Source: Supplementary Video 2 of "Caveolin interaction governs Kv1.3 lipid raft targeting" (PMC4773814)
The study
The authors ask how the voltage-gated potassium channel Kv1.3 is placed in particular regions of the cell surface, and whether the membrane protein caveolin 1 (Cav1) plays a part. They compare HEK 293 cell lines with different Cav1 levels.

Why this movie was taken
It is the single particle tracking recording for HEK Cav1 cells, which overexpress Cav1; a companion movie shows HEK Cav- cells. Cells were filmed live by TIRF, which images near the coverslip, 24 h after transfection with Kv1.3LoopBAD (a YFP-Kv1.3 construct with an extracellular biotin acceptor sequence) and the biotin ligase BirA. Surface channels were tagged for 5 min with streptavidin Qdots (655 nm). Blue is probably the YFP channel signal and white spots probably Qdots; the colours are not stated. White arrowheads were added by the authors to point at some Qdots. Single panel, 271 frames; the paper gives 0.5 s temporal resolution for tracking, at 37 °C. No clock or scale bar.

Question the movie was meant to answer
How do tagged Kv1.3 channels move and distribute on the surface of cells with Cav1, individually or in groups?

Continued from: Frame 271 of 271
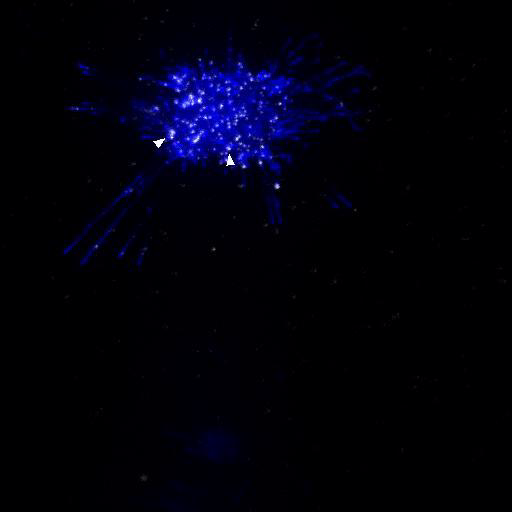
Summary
Kv1.3 sets membrane potential locally, so how firmly its position is held affects which partners it works with. In this Cav1-overexpressing HEK cell, two behaviours coexist. In the cell body many surface channels stay local: in its central part about half to two thirds of Qdot positions are still occupied 15 to 30 s later, against about a tenth by chance, and the marked sites stay occupied from frame 1 to 271, nominally 135 s. On the processes, single channels move. One Qdot on the curved far-right process travels from near the tip toward the body, about 13 spot widths in roughly a minute (frames 100 to 225). Another drifts steadily inward on a lower-left process (frames 30 to 185), and others wander both ways. Retrograde actin flow, which carries surface-bound virus along processes in HeLa cells (PMC2518865), could drive the inward drift, and diffusion the wandering. At the left arrowhead, a group turns from side by side to upright, merges, reopens and roughly doubles in brightness without a visible spot joining it. Cav1-rich domains could retain the body channels, but so could cytoskeleton, scaffolds, streptavidin bridging or trapping against glass.

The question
Largely, but not for mechanism. Tagged Kv1.3 is crowded on the cell body and sparser along processes, as single spots and compact groups. Individual motion is clear on the processes (frames 120, 150, 180 and 210 for the far-right Qdot). Groups mostly stay in place and rearrange: frames 151, 180 and 241 show the left arrowhead pair separate, merged and separate again. Its turn near frames 31 to 60 may be two channels moving together, but no group travels far. The same position test in the companion Cav- movie leaves fewer positions occupied after 30 s, about 0.2 to 0.4 after chance correction against 0.6 here, and fewer than its off-cell spots, whereas here the body matches them. That is in line with firmer retention with Cav1, but crowding, blinking, compression and one recording per line forbid a firm conclusion. The movie has no scale bar, and fast channels may be missed.

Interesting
First, channels on one process move differently: on the second lower-left process a faint Qdot drifts inward almost linearly while a brighter one goes back and forth (frames 31 to 180). One may be coupled to actin flow and the other free in the membrane. Confidence is high for the movements, low for the cause; labelled actin and blebbistatin would test it.

Second, YFP along the shaft of the third lower-left process fades from about frame 121 and is mostly gone by 211, while its tip stays and the outermost process brightens. The shaft may thin, break or lift from the glass. Confidence is good for the loss, though compression blurs its timing; uncompressed TIRF with a membrane dye would help.

Third, YFP over the body rises by about a quarter from frame 1 to 271, while Qdots stay densest on the left half. Channels may accumulate near the coverslip, or the membrane may settle closer; display scaling cannot be excluded. Surface label alone would not show new arrivals, because tagging ended before filming. A membrane dye beside YFP, and monovalent streptavidin for the clusters, would separate these causes.

